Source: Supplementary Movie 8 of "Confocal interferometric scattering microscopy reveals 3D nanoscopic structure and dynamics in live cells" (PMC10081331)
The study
The authors adapt a commercial confocal laser scanning microscope for label-free interferometric scattering imaging (confocal iSCAT, 445 nm laser) and test it on structures inside live cells, alongside confocal fluorescence.

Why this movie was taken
It belongs to the part on small particles in the cell. A live COS-7 cell (African green monkey kidney) expressing clathrin light chain fused to mCerulean3 was imaged at 1 Hz, 37 °C, with an active focus lock holding one focal plane. Grey is background-corrected iSCAT contrast, with no label; an object can look darker or brighter than background, depending partly on its height. The caption says clathrin fluorescence (cyan) was recorded simultaneously, but no cyan is visible in the first and last frames. The matching figure shows the cell periphery and is said to contain vesicles, endoplasmic reticulum network and microtubules. Single panel, no printed clock; 109 frames in the file. Scale bar 10 µm by the caption; the bar carries no label. Identification rests on the file's caption and file order; the missing cyan leaves some doubt.

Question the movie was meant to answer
Which small particles can be seen without a label, and how do their position and contrast behave over time?

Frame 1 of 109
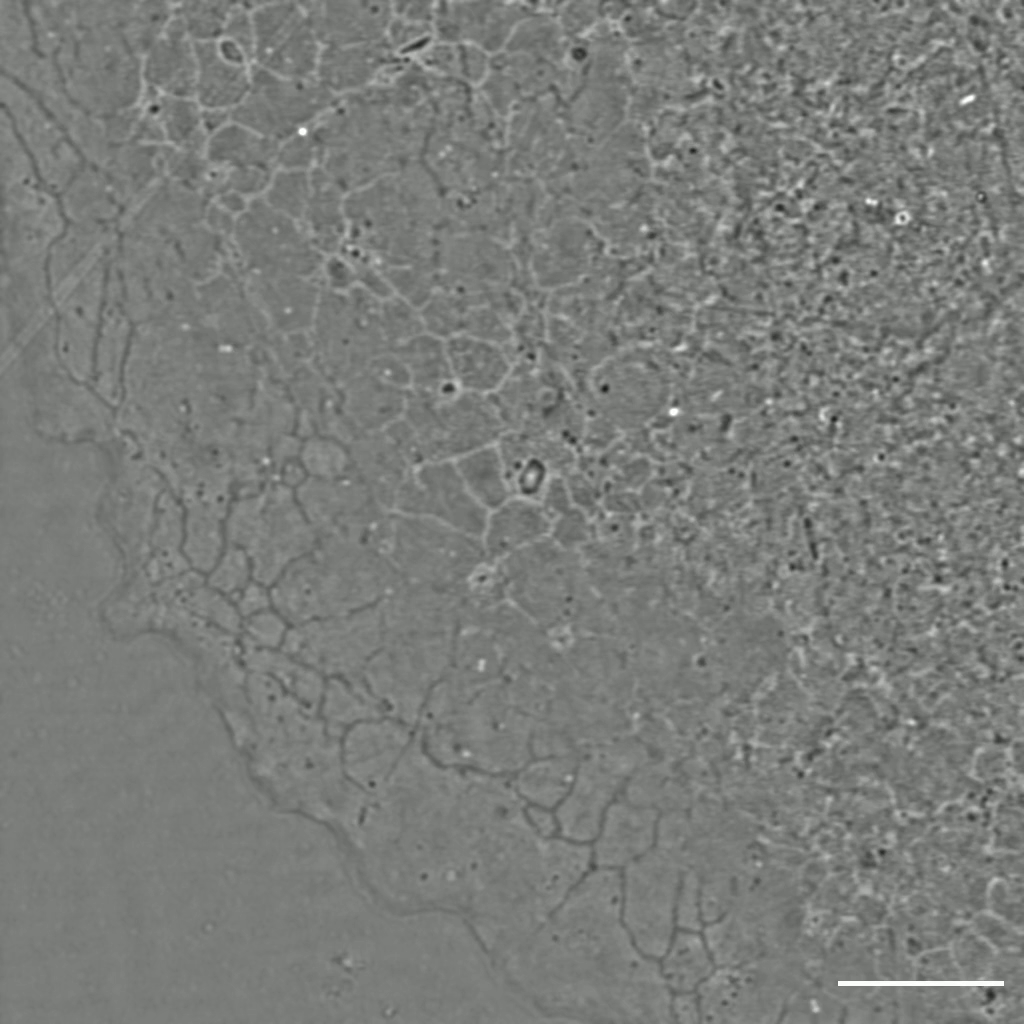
The thin margin of a living COS-7 cell lies spread on the coverslip, and its endoplasmic reticulum (ER) probably forms the polygonal mesh of tubules meeting at three-way junctions. In such cells, motors and growing microtubules pull ER tubules outward, membrane fusion joins them into junctions, and vesicles travel along the same microtubules. Clathrin assembles on the plasma membrane into pits roughly 100 nm across, which normally bud inward within about a minute.

Contrast here comes from light scattered by the structures interfering with light reflected at the glass, so its sign depends partly on height. The mesh is mostly dark near the free edge and mostly bright farther in, which fits tubules sitting higher as the cell thickens. Deeper still, crowded, overlapping organelles merge into dense speckle where single structures are hard to follow.

Scattered among the tubules are compact dark and bright particles and a few ring-like bodies, probably vesicles, endosomes, lysosomes or lipid droplets. Short rods could be small mitochondria. No clathrin light chain signal is visible, so no particle can be called a coated pit. The cell looks well spread, with an intact network; later frames will test which particles stay anchored, which travel, and which change contrast in place, perhaps by changing height.

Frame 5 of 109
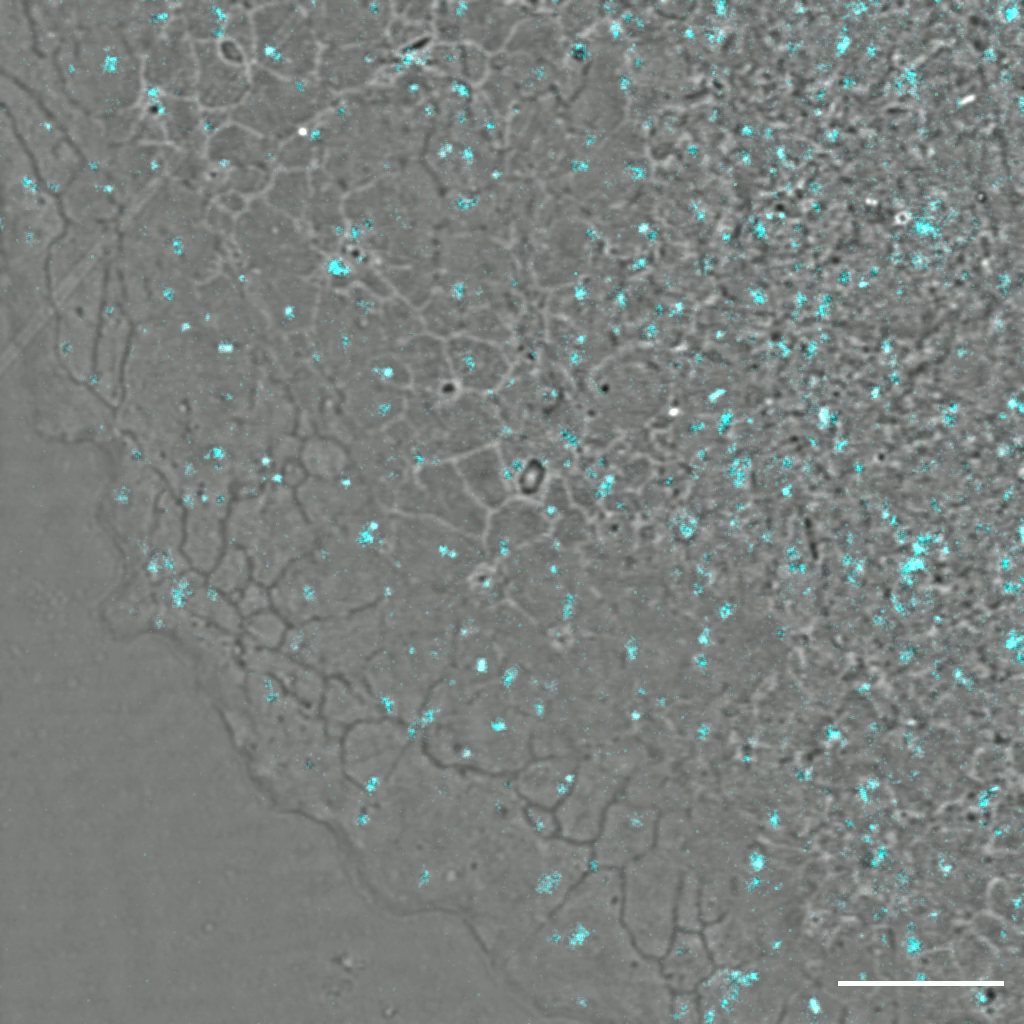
The cell carries about 260 separable clathrin assemblies across its margin and in the crowded interior, probably a mix of coated pits, larger flat plaques and clathrin on endosomes. Their appearance together is the fluorescence channel being shown over one held moment, so the cell has not yet had time to assemble, move or remodel anything. The puncta are confined to the cell, which supports the movie's identification.

Without label, clathrin sits mainly on dark particles: about two thirds of the puncta cover a compact dark spot, against under a third of nearby positions without clathrin. Bright spots lie under clathrin only slightly more often than elsewhere, and toward the margin no more often. Most clathrin structures therefore probably share a similar height, perhaps close to the membrane facing the glass.

The reverse does not hold. A strong dark particle at an ER junction, the brightest compact particles and the large ring-like body lack detectable clathrin, although two small dark particles touching that ring carry it. Those without clathrin are probably other organelles, such as lysosomes, lipid droplets or mitochondria, so contrast sign alone does not identify a clathrin structure.

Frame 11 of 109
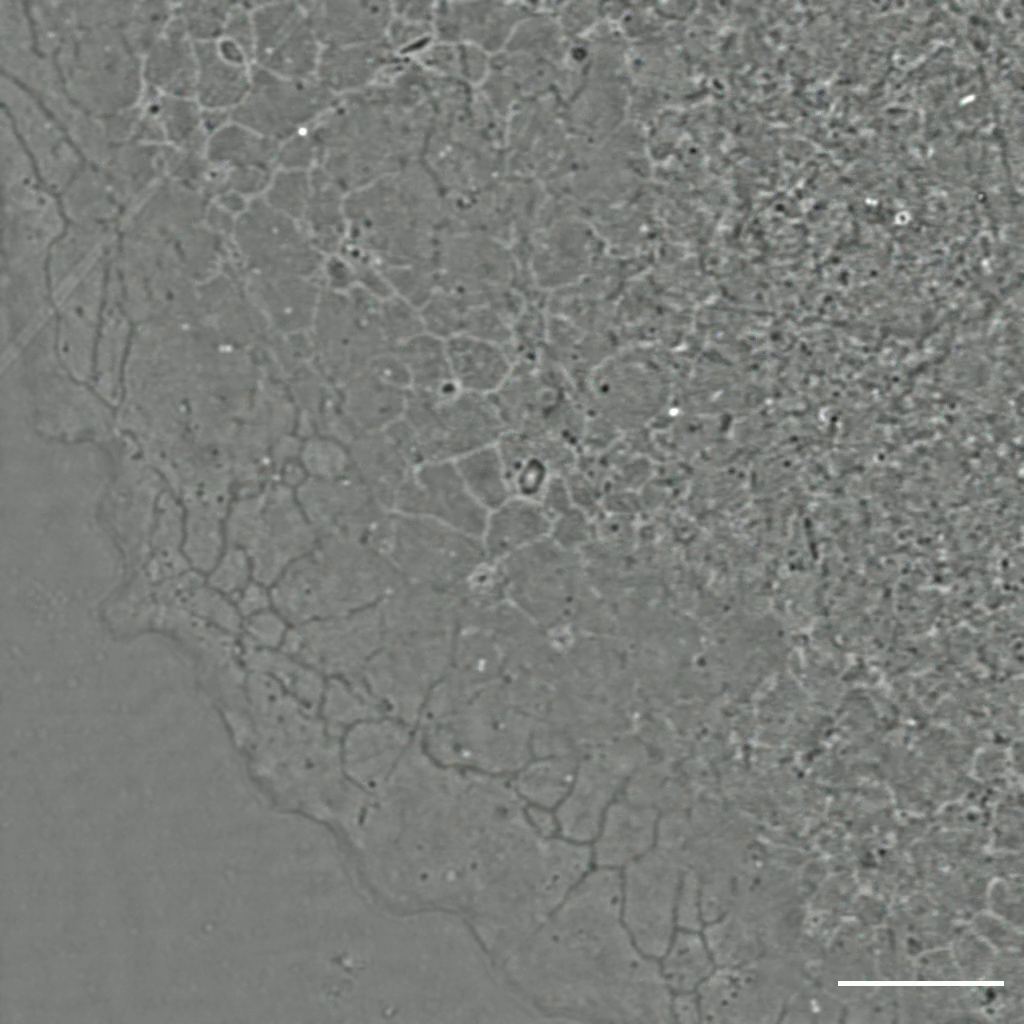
The cell shows no change across this interval, because the scattering image is still the same held moment and only the clathrin light chain display is switched off. Its loss everywhere at once is therefore neither uncoating nor bleaching, and unchanged positions say nothing yet about which structures are anchored.

Many of the structures clathrin marked can still be found without label: the dark body beside the ER junctions in the upper margin, the two small dark particles touching the large ring-like body, and a short dark rod farther in. Most clathrin patches measured about half a micrometre, and only about one in twenty reached a micrometre. Optical blur enlarges a single pit, so most could be pits or small groups of them, while the few largest are more likely plaques, pit clusters or clathrin-bearing endosomes. In other cells pits last about a minute and plaques several minutes (PMC2731173), so lifetimes could separate them, but a single clathrin image gives none.

In the crowded interior, some patches leave no clear counterpart, probably because scattering from overlapping organelles hides them.

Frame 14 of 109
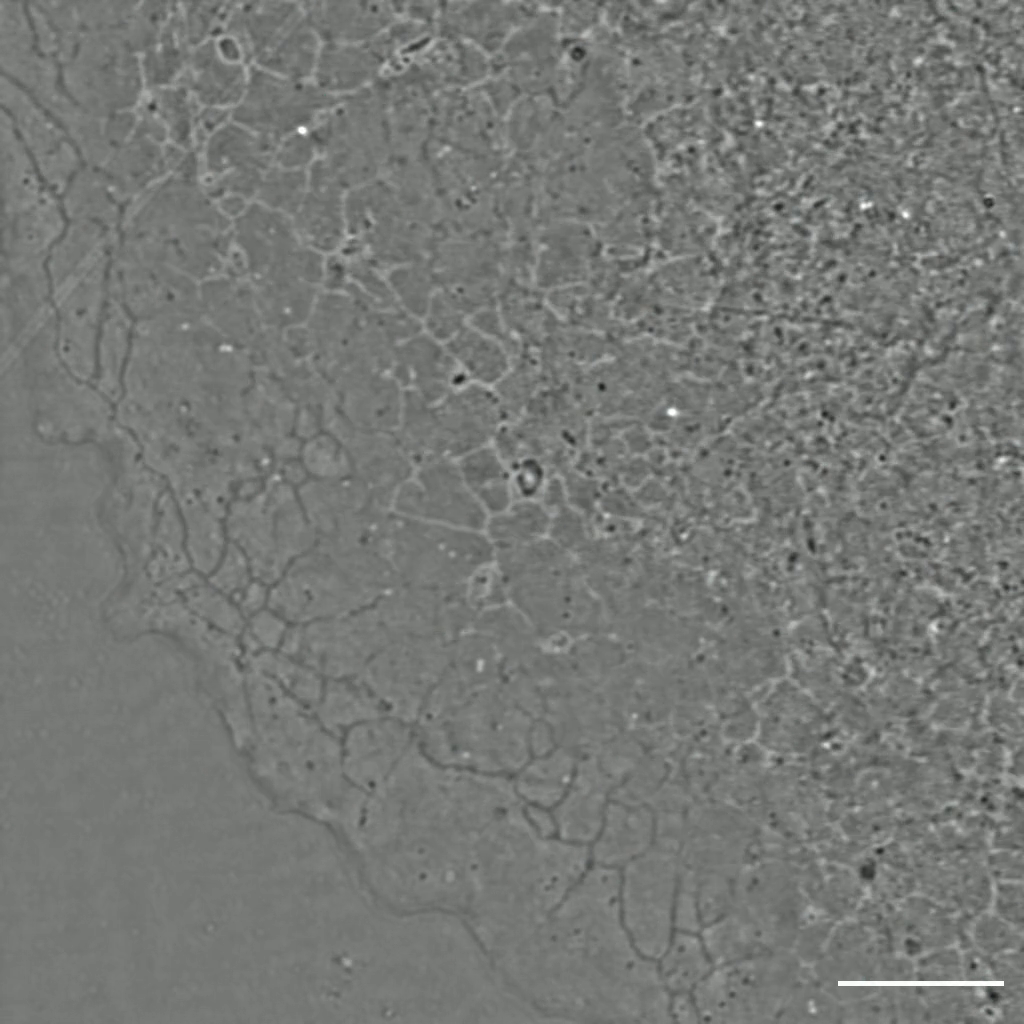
The ER and its neighbouring organelles are remodelling within three seconds, the first real motion the movie shows. A dark particle at a junction in the middle of the network shifts by roughly 0.7 µm, mostly in the first second, and then stays; the adjacent polygon changes shape along with it. This burst and pause fits microtubule motors pulling on the particle or the ER tubule it touches, though no motors or tracks are identified here. The dark ER mesh near the free edge changes much less, so remodelling is uneven across the cell.

In the crowded interior, one particle goes from dark to bright and back to a dark-centred form almost in place, while a bright ring with a dark centre becomes a compact bright spot. At 445 nm, a height change of only about 80 nm could reverse the contrast, so these vesicles are probably bobbing vertically, although rotation or replacement by an overlapping vesicle remains possible.

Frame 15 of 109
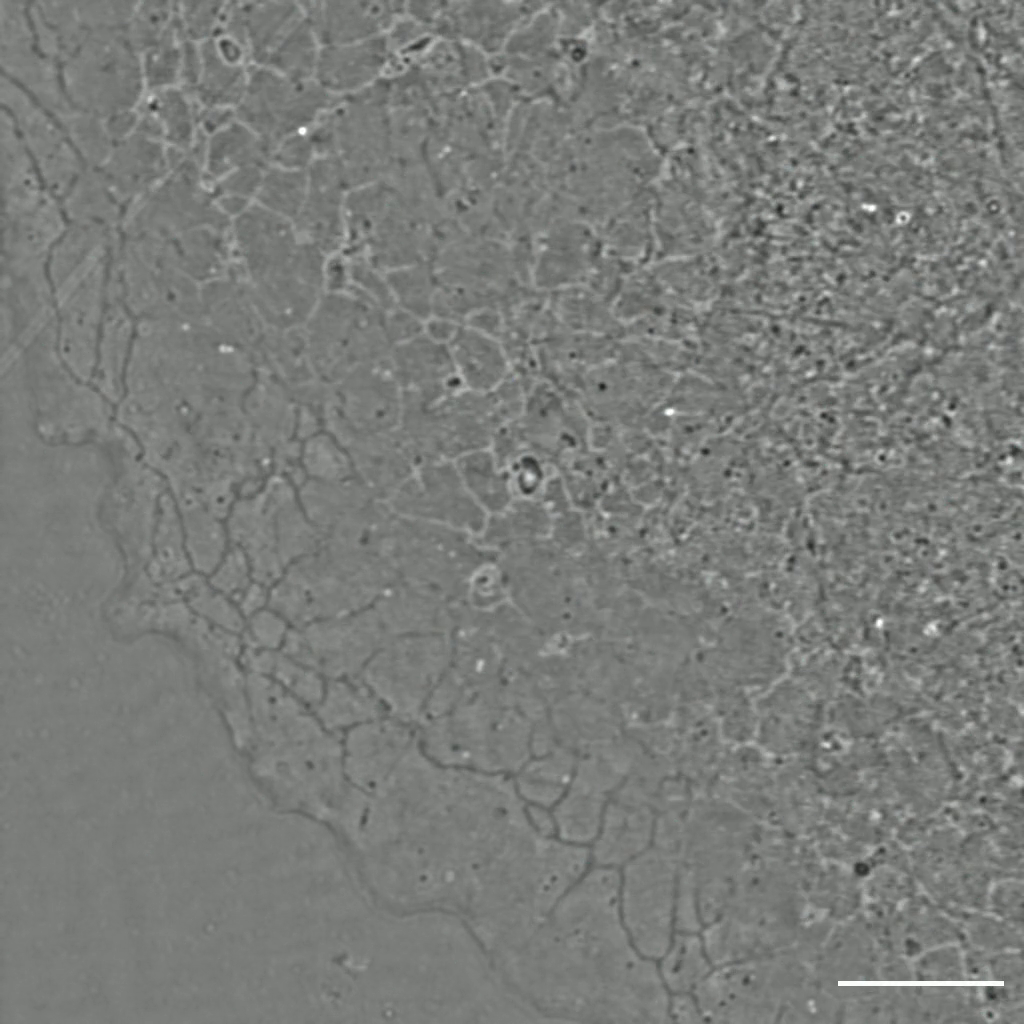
In the crowded interior, small organelles again change contrast almost in place, which supports vertical bobbing or rotation of single vesicles. A compact bright vesicle becomes a bright ring around a dark centre, and a dark particle nearby becomes a dark ring with a paler middle, each shifting by only a few tenths of a micrometre. The bright pair beside the ringed vesicle barely changes, as does the peripheral mesh, so a focus shift of the whole field is unlikely.

The ER keeps remodelling in the middle of the network. A small closed loop becomes clear above the dark junction particle, and that particle moves about another 0.3 µm, so its pause in the last note was brief. Farther toward the edge, an elongated bright body becomes rounder with a curl inside, perhaps a vesicle turning or an ER loop refolding. The loop could come from tubule fusion, but a tubule tilting into view would look the same.

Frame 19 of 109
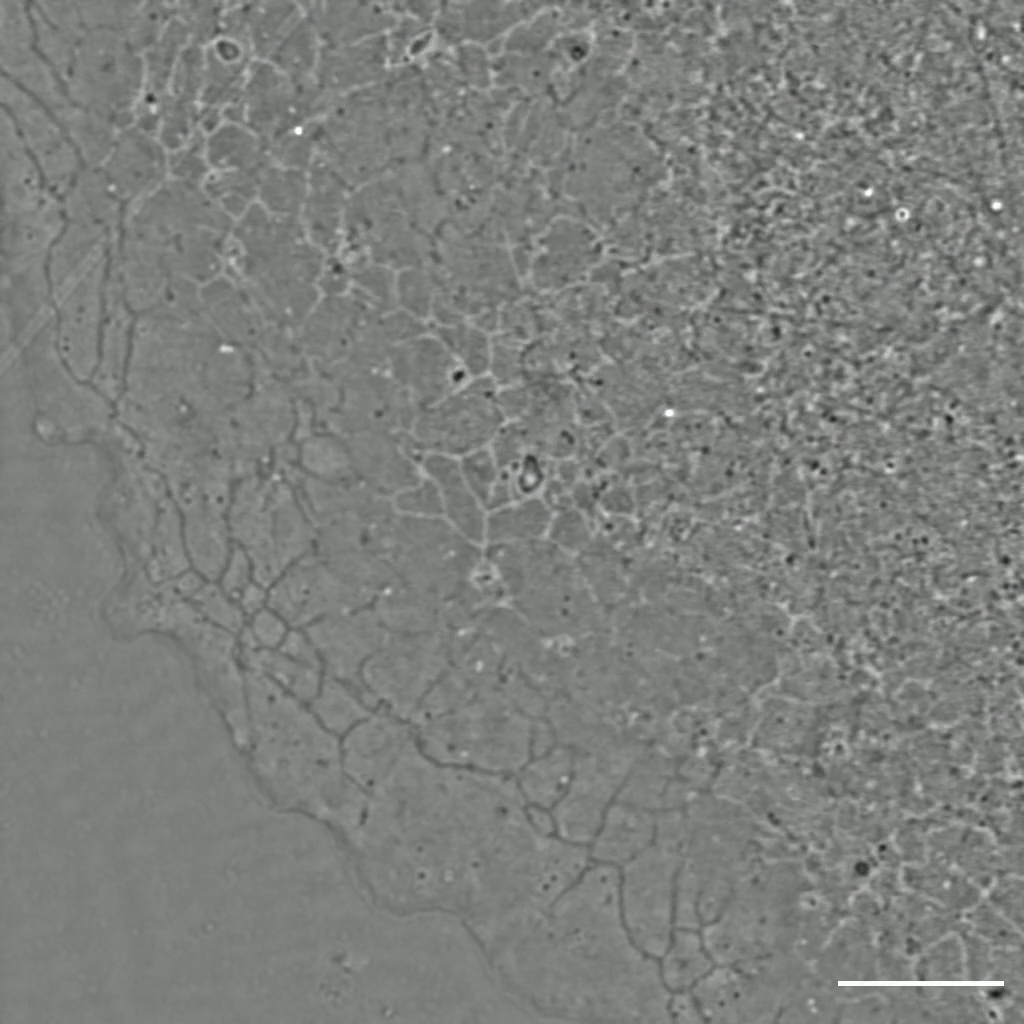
The vesicles deep in the crowded interior keep changing contrast, and two neighbours do so out of step. One stays a bright ring except for a single second as a compact bright spot; the other goes from dark to bright, back to a dark ring, then bright again. Their differing sequences favour independent vertical motion or rotation of each vesicle over a focus shift. The bright pair, steady earlier, moves about 0.9 µm away from the ringed vesicle over four seconds and now looks like one particle. Such progress could be motor-driven, but a drifting or tumbling pair would look similar.

In the middle of the ER network, the small loop seen in the last note is no longer distinct, so it either closed up or moved out of view. The curled body toward the edge is now a star-like node meeting an ER tubule, which favours an ER junction or a vesicle touching one over a free vesicle. The peripheral mesh changes less, perhaps because its tubules are better anchored.

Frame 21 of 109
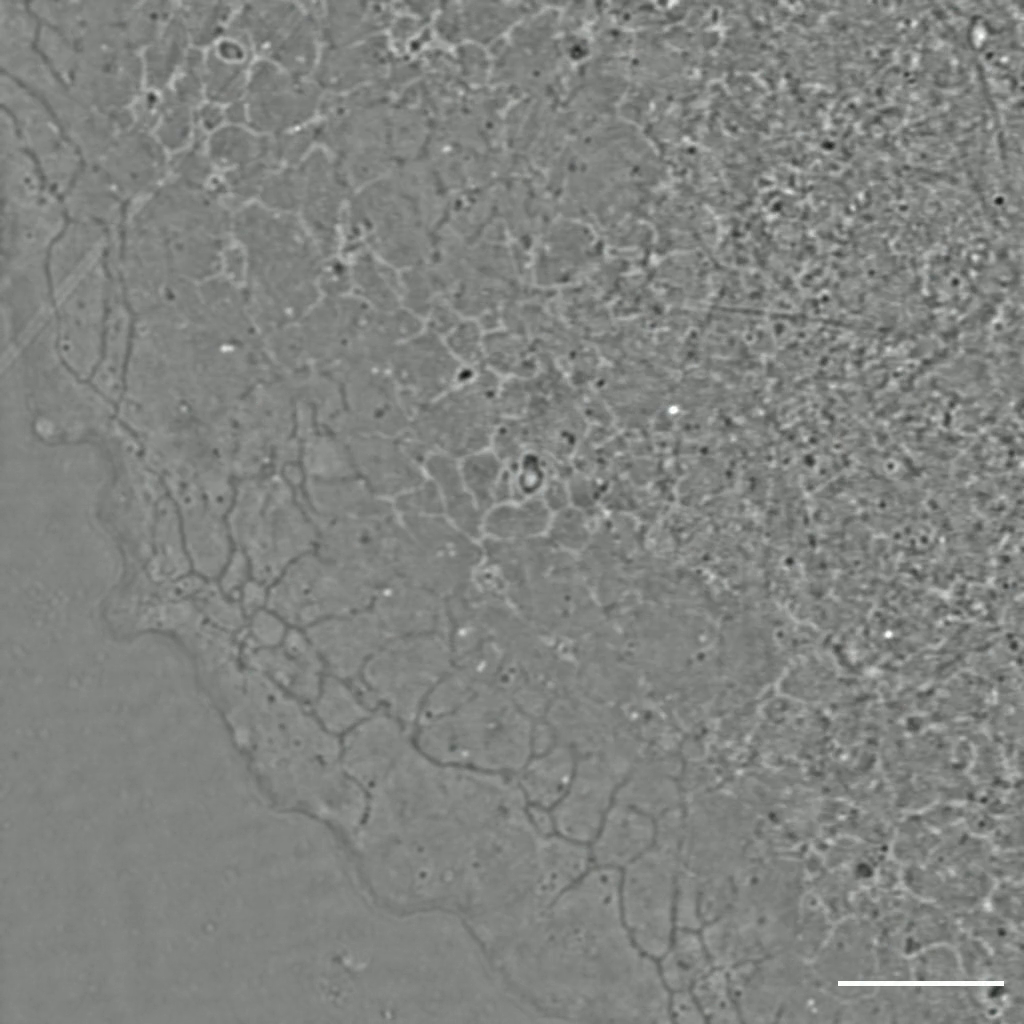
The interior vesicles lose their bright contrast almost together. The ringed vesicle shrinks to a bright speck in one second and is untraceable by the next; the moving pair also fades, and a bright neighbour is dark within a second and stays so. This weakens my earlier case for purely independent bobbing, since the surrounding cytoplasm may also shift locally. Another bright vesicle nearer the ER network persists, as does the peripheral mesh, which still argues against a whole-field focus shift. Farther along the interior, a new bright particle appears within a second, probably changing height or arriving rather than forming.

The ER network's dark junction particle advances about 0.5 µm, and nearby polygons change outline. In the upper margin, a dark spindle-shaped body becomes, within one second, a compact dark spot beside a small faint ring, among ER tubules. Turning or tilting would do this more readily than true reshaping at that speed, though a brief separation of two touching bodies would look the same. A straight filament over 10 µm long becomes clearer in the interior; it could be a microtubule or actin bundle, but no vesicle is seen following it.

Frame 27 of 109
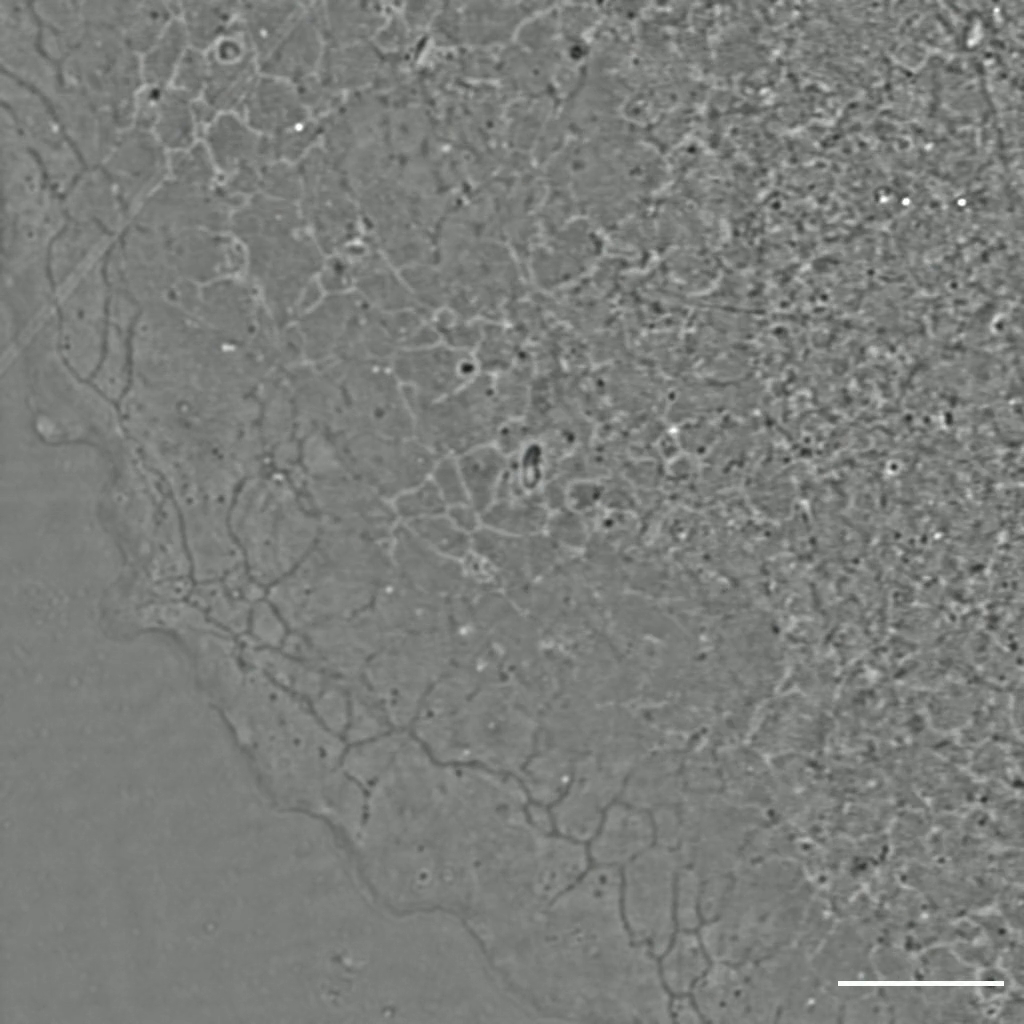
Several vesicles in the crowded interior turn bright within two seconds, and three then hold position for about four. One is probably the dark particle visible there before: it travels about 2 µm, mostly in the first three seconds, turning bright on the way, then stays nearly still. If so, that single vesicle combined a short, perhaps motor-driven run with a height change, and the bright specks are not newly formed. Their joint appearance again suggests local cytoplasmic movement, since the specks near the cell edge do not brighten with them.

The persistent bright vesicle near the ER network jumps about 1.2 µm in one second, dims, then stays beside a small ER loop. Tethering there is possible, but proximity alone cannot show it.

The ER polygons around the elongated ringed body redraw their boundaries. Part of the peripheral mesh also rearranges: a pair of parallel tubules is lost, and neighbouring tubules meet at a compact node, so anchoring there is only partial.

